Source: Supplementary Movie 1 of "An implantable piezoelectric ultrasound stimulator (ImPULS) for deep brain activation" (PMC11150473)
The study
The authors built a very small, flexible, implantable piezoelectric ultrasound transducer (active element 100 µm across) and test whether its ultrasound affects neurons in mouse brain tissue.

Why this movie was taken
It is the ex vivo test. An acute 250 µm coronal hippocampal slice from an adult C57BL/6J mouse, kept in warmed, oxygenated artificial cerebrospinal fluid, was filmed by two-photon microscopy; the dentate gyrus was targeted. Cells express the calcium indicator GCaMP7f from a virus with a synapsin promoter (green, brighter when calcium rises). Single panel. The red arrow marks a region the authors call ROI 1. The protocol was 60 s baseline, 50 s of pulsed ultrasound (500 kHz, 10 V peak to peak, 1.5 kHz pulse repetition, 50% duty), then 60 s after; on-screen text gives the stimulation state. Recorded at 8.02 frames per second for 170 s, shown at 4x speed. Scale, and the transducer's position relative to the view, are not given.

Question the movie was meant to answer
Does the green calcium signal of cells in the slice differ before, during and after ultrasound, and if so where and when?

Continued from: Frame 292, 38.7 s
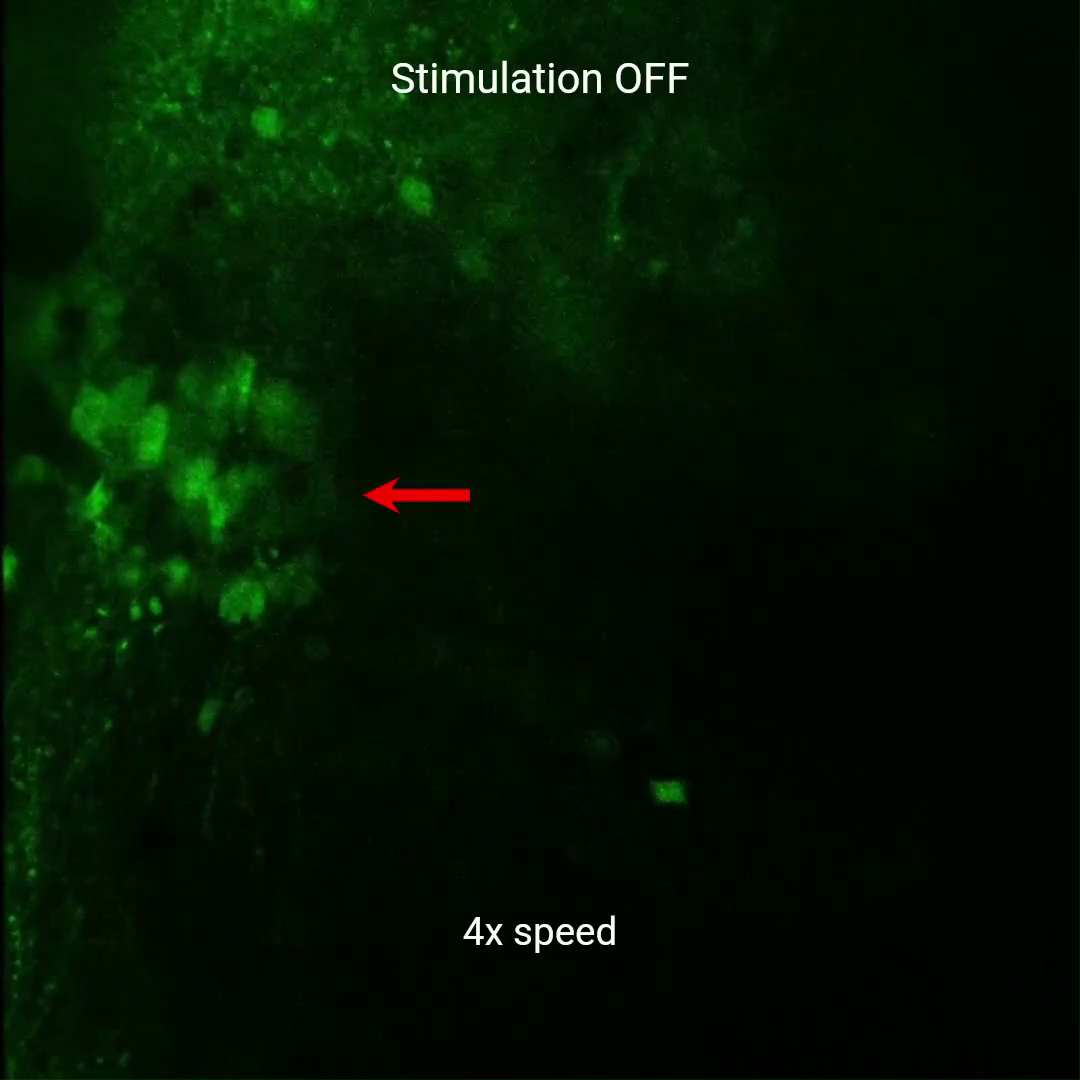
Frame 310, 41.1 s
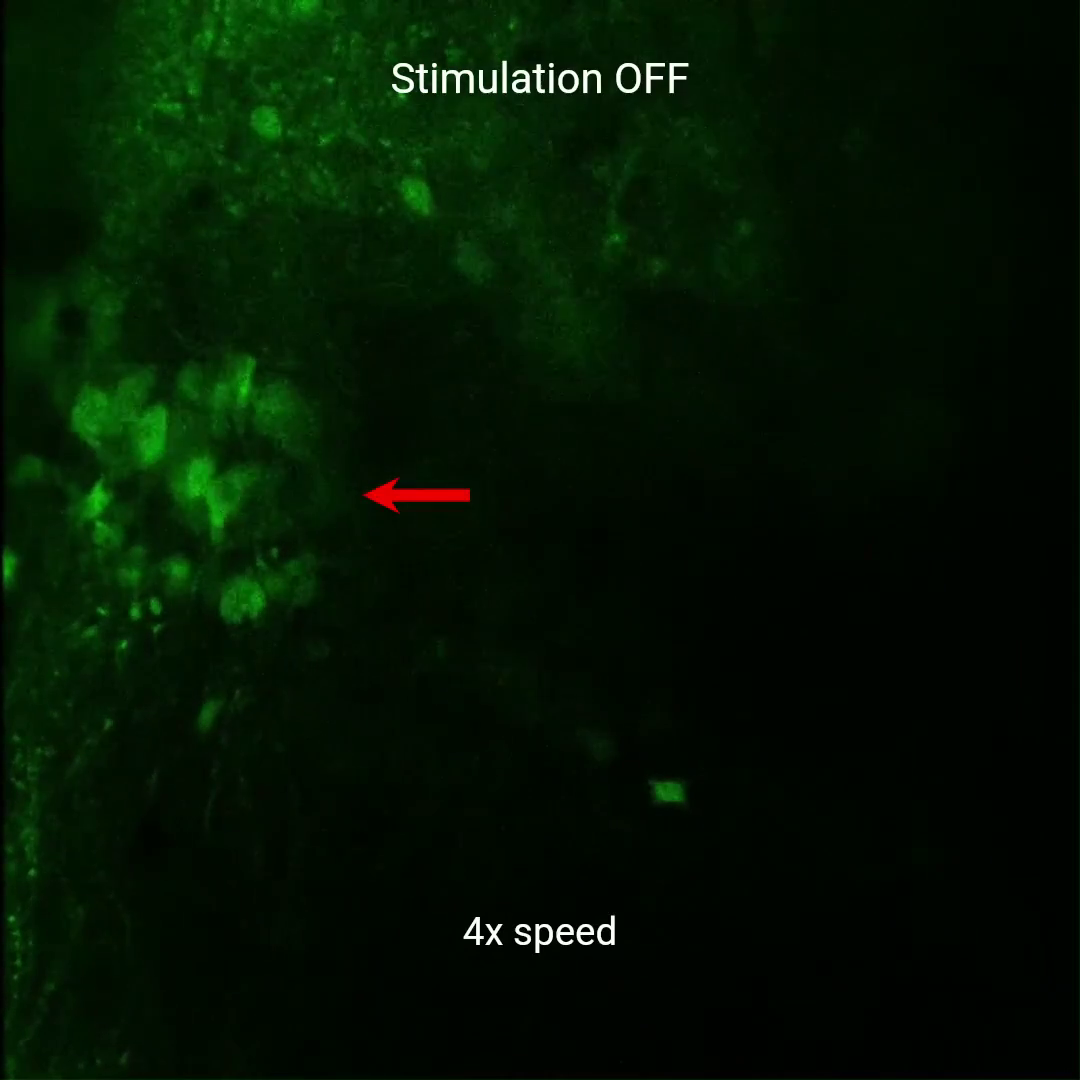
The slice stays quiet, and the possible response near the arrow tip has not developed. The dark, rounded area with its faint surround blends back into dim tissue within a few samples instead of brightening, so it was probably image grain or compression rather than calcium entering a weakly labelled neuron.

The central clustered cells and the faint soma below the scattered neurons have clearer edges, but the clustered cells show no matching rise in brightness. The neurite felt smooths over the same interval, so this too probably reflects less grain. The isolated bright cell shows no transient.

These 2.4 s simply extend the baseline to about 41 s. Because single spikes may be invisible here, the quiet describes a lack of bursting and of network discharge rather than a lack of all firing.

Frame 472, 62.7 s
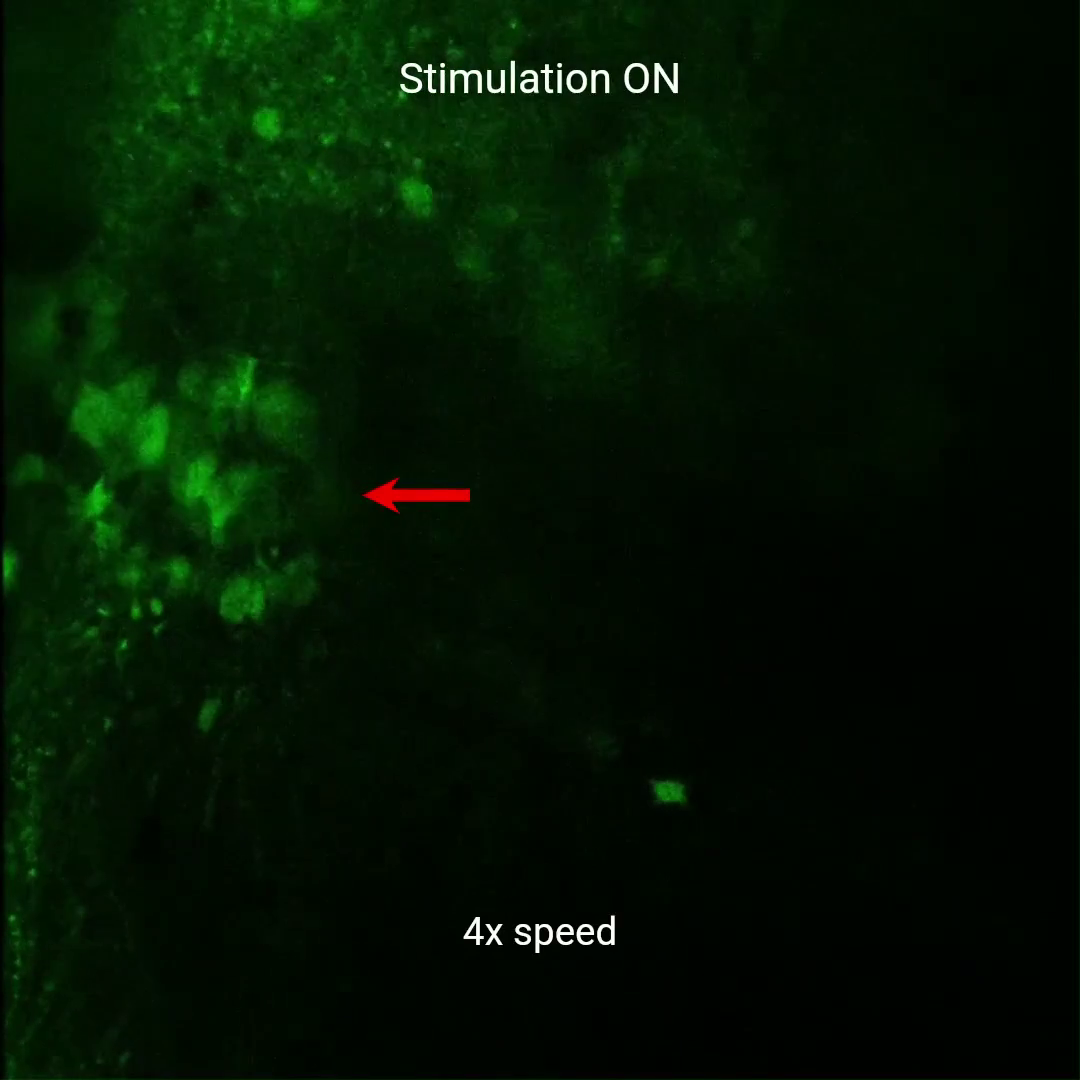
The slice enters ultrasound stimulation, switched on at about 60 s, with no immediate calcium response. Up to about 3 s into the pulses, the scattered somata stay within their baseline flicker and the tissue at the arrow tip remains dim. In cultured cortical neurons, ultrasound raised calcium after about 0.2 s [PMC8789820], and GCaMP7f would report strong firing within a fraction of a second, so these cells show no synchronous burst at onset. Slower routes, such as mild heating or network recruitment, remain open.

One slow change began before the pulses. From about 40 s, the upper rim of the central clustered soma brightens gradually, about 10% by now, while the soma's brightest part keeps dimming slightly. A shift of indicator signal from one part of a cell to another fits slow tissue creep better than a calcium rise filling the cytoplasm. The isolated bright cell also continues a gentle ramp of about 5%. Both trends must be discounted when judging what ultrasound does, as neither changes course at onset.

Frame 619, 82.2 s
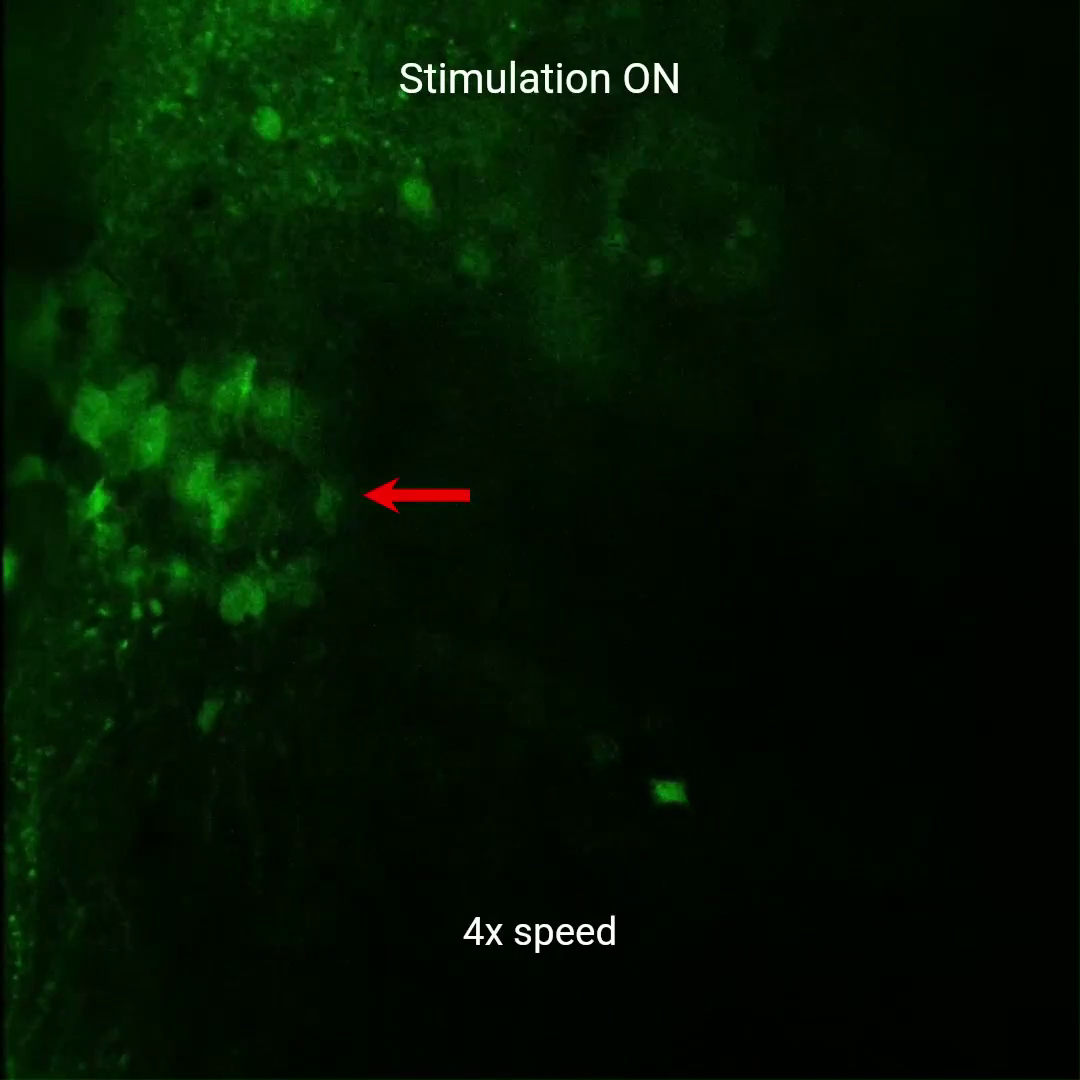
A previously dim cell at the arrow tip brightens strongly, beginning about 16 s into ultrasound. The site stays at its dark baseline through 75 s, leaves it by about 76.6 s and climbs smoothly to about 75% above baseline by 82.2 s. It is still much dimmer than the cluster, but the rise is far outside the flicker and strengthens sample after sample.

Taken as calcium, a climb over several seconds suggests repeated firing or continuous entry rather than one spike. The delay is hard to explain: mechanosensitive calcium build-up in cultured neurons took about 0.2 s [PMC8789820], so direct gating would be expected sooner. Mild heating, network drive, store release or a spontaneous event remain possible. The cell first appears as a broad haze and then tightens, as a soma coming into focus would, although its neighbours neither jump nor change sharpness.

Most neighbours do not follow. A patch of the soma at the far edge of the cluster rises about 15% over roughly the same time, more slowly and starting earlier, and the central soma's rim continues its gradual pre-stimulus ramp. The change is therefore local rather than a network-wide surge.

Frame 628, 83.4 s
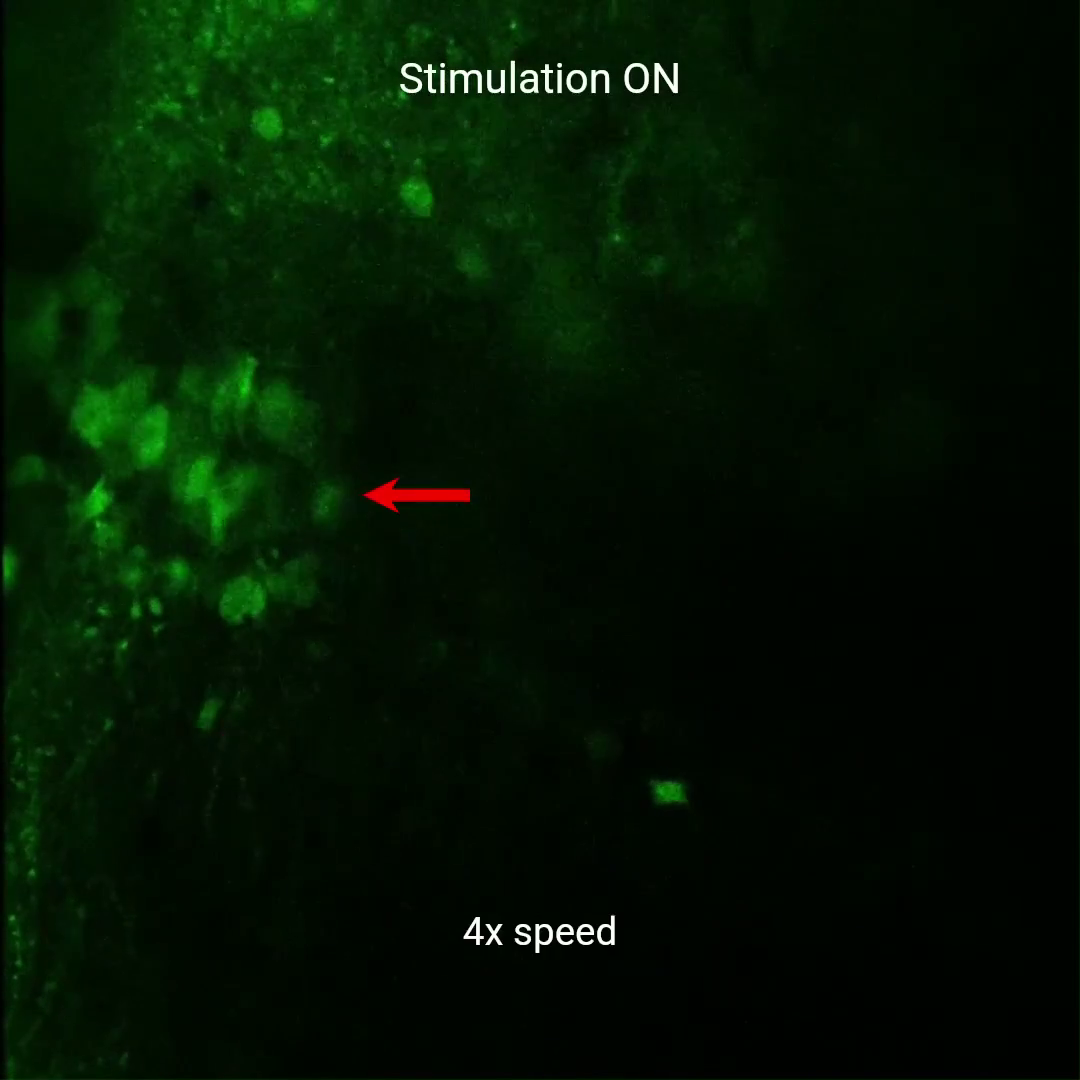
The cell at the arrow tip is still gaining signal and reaches its peak by the end of this 1.2 s, at nearly twice its resting brightness and about 23 s into ultrasound. Its small body looks rounder and more evenly filled, while still much dimmer than the cluster. The climb to this level has taken about 7 s. GCaMP7f responses to one or a few spikes rise within a fraction of a second, so if this is calcium, entry or release must have outpaced removal throughout, through repeated firing or a sustained conductance.

The large soma at the cluster's upper edge nearest the arrow looks fuller from 82.5 s onward, but its brightness does not rise, so it has not been recruited. The scattered somata and isolated bright cell keep their place and outline, which weakens a field-wide focal shift. Local tissue displacement by ultrasound remains possible, as does spontaneous activity.

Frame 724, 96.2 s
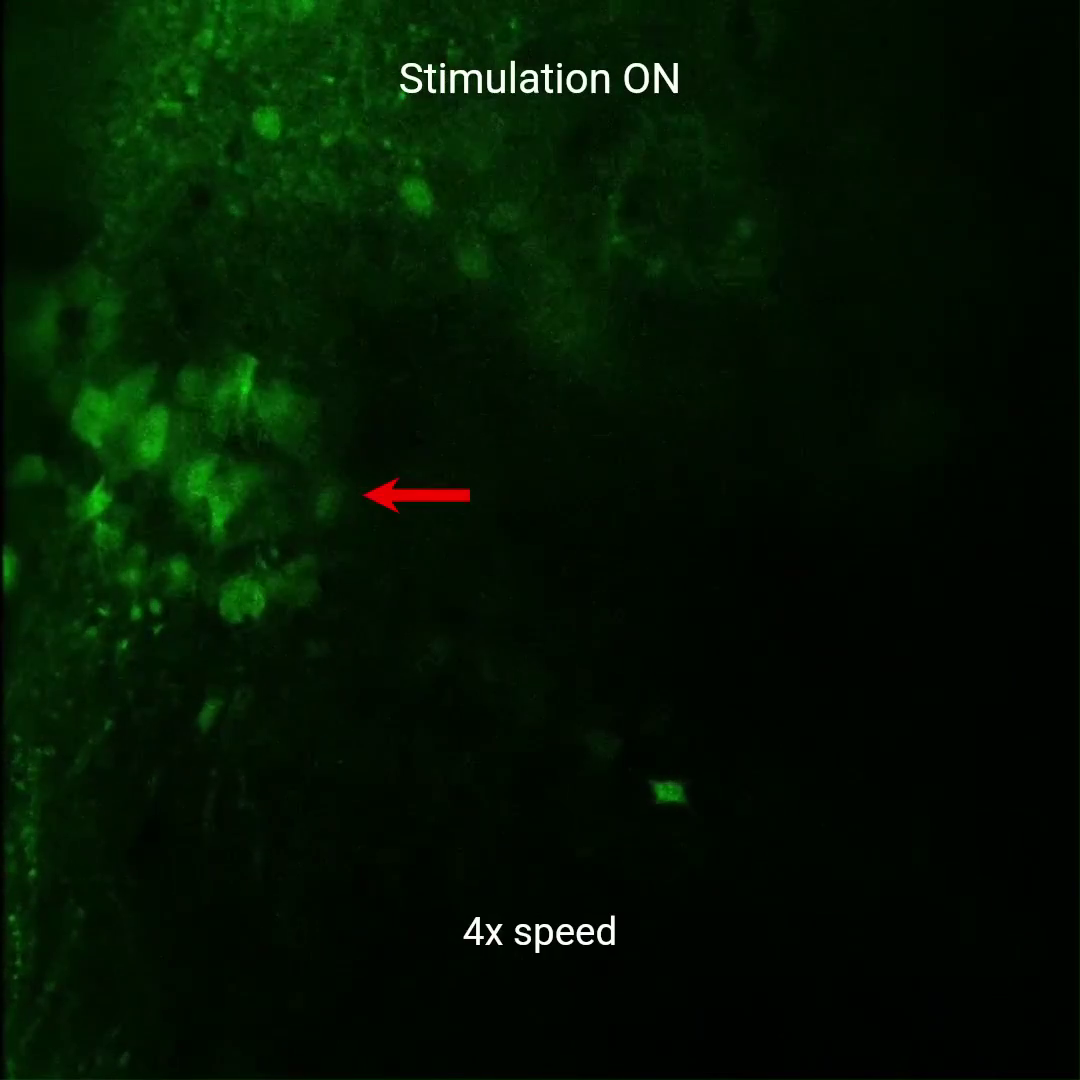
The cell at the arrow tip gives up about a third of its calcium signal while ultrasound is still on, then levels off. It falls from nearly 90% above its resting brightness at 83.4 s to about 65% by 91 s and stays near there to 96.2 s, so extrusion first outpaces entry and the two then approach balance.

A partial fall to a high plateau suggests an initial phase of faster entry followed by a smaller, lasting one. Adaptation, partial channel inactivation or returning inhibition could do this, as could a spontaneous event with a slow tail. The cell's outline does not broaden as it dims, which argues against simply slipping out of focus.

The central clustered soma also changes: its upper rim, which had been rising slowly since baseline, now brightens several-fold faster and begins to enclose a darker centre. This could be calcium in cytoplasm around a nucleus, but the soma's bright part has been fading in parallel, so tissue creep bringing a different level into focus is at least as likely. The weak rise in the far-edge soma is receding. The scattered somata show no transient, so there is no general spread.

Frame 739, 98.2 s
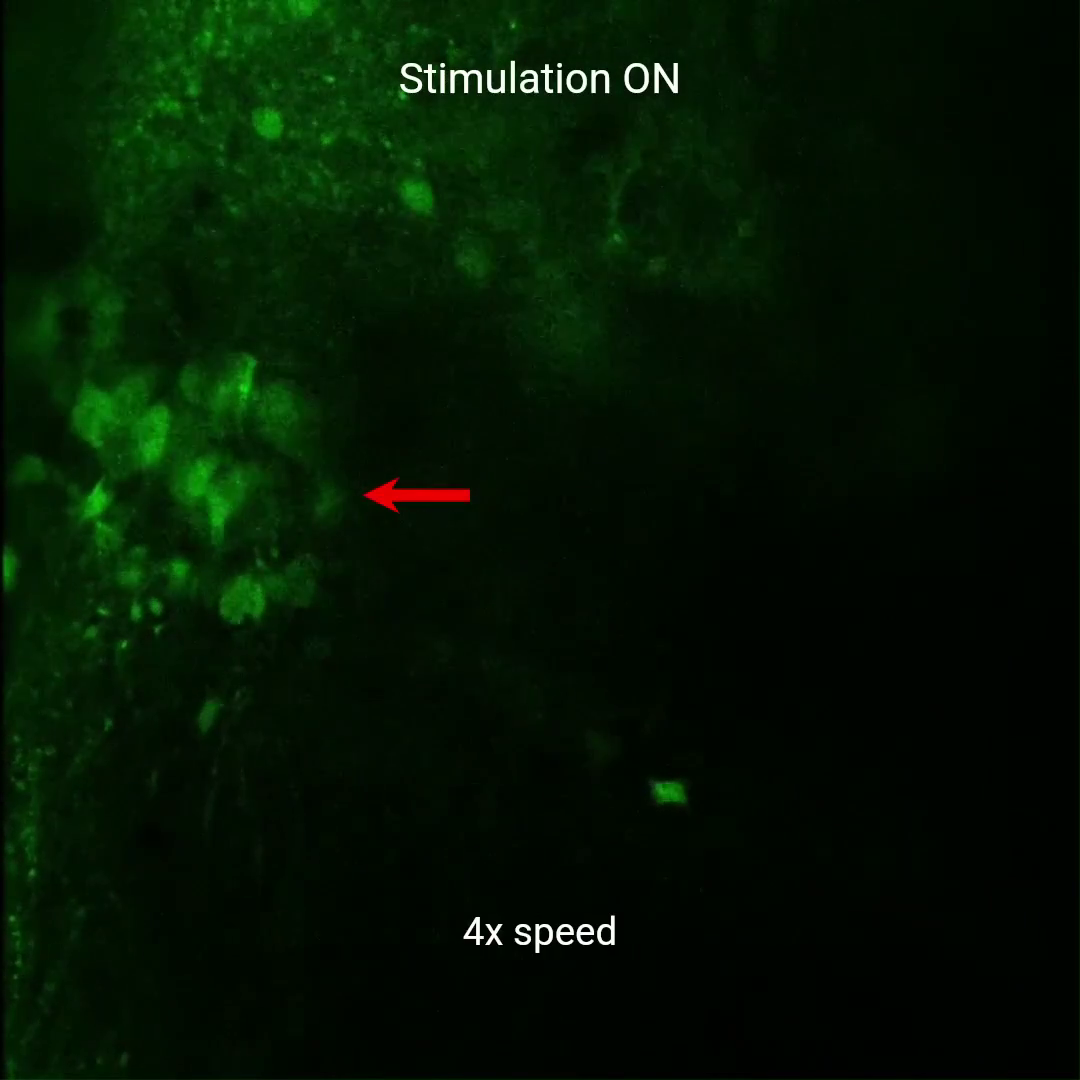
The cell at the arrow tip holds a calcium plateau about 38 s into ultrasound, with entry and removal probably close to balance. Through these 2 s it stays about 60% above its resting brightness, roughly two-thirds of its peak rise; its edges soften toward the end, but its mean signal does not fall.

GCaMP7f released from a brief calcium load should dim noticeably within 2 s, so a plateau persisting well after the peak at 83.4 s is more than indicator lag. It could mean continued firing, a lasting small conductance or slow mitochondrial release of stored calcium. A cell that had come into focus through tissue movement would also hold steady like this.

In the central clustered soma the upper rim keeps brightening, while the scattered somata and isolated bright cell show no transient, so pulsing is not visibly recruiting the population. If ultrasound sustains the plateau, it should fade after the pulses stop, near 110 s.

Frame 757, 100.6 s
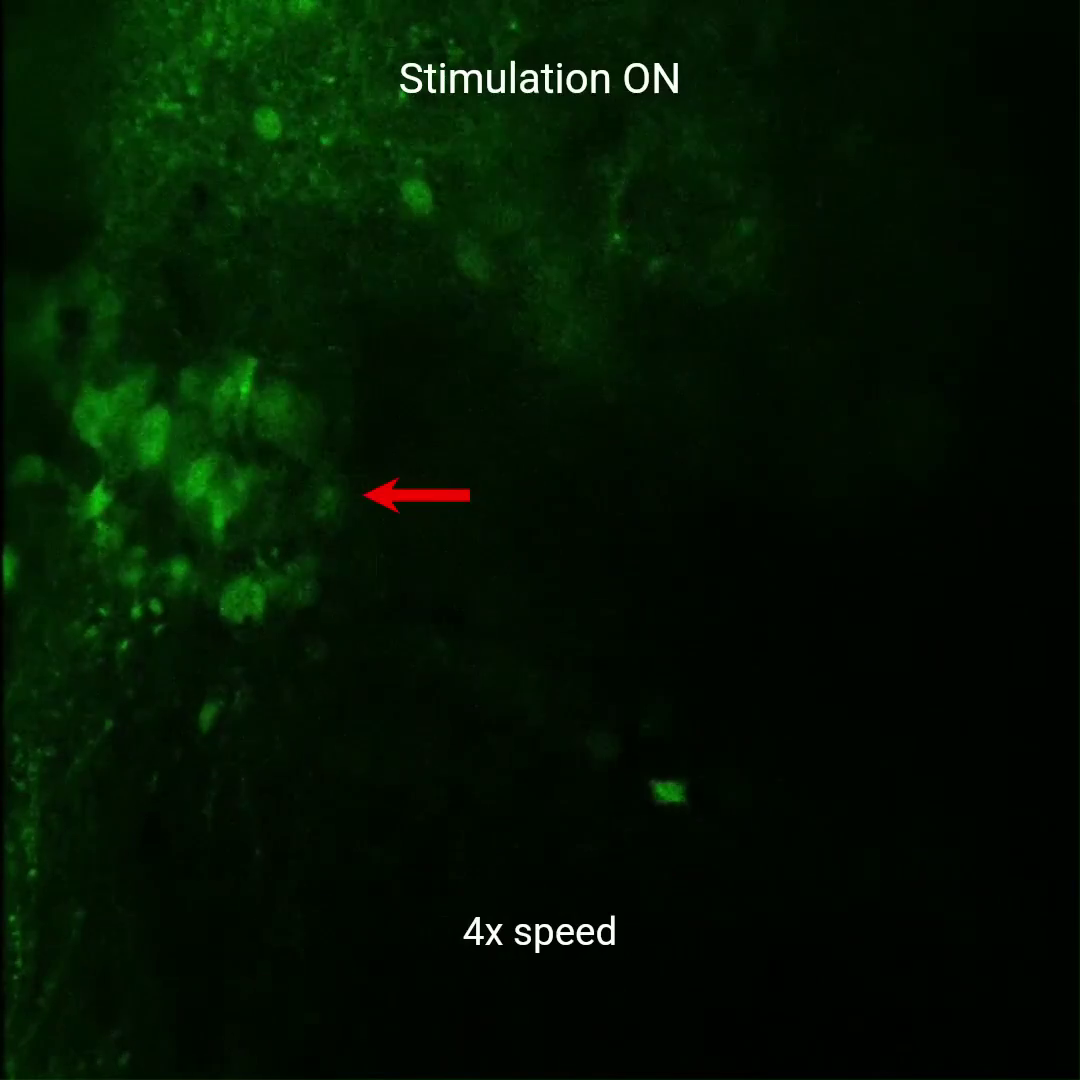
The cell at the arrow tip keeps its calcium plateau about 40 s into ultrasound, still about 60% above rest, neither returning to its dark baseline nor starting a second rise. Its small body sharpens and softens from sample to sample, a little clearer at 99.4 s and again at 100.6 s. Those swings are no larger than flicker, so they are not evidence of separate calcium transients. A steady level fits a lasting small conductance or continued firing, but a cell now in focus would look the same.

The central clustered soma's upper rim continues to brighten, and a darker centre is now outlined. Its neighbours do not brighten with it, so this is a change within one cell, from local calcium or from tissue creeping through focus, rather than recruitment of the cluster. The scattered neurons show no transient, and the faint soma beside the isolated cell stays at its baseline level. The useful comparison is still what the arrow-tip cell does once the pulses stop.

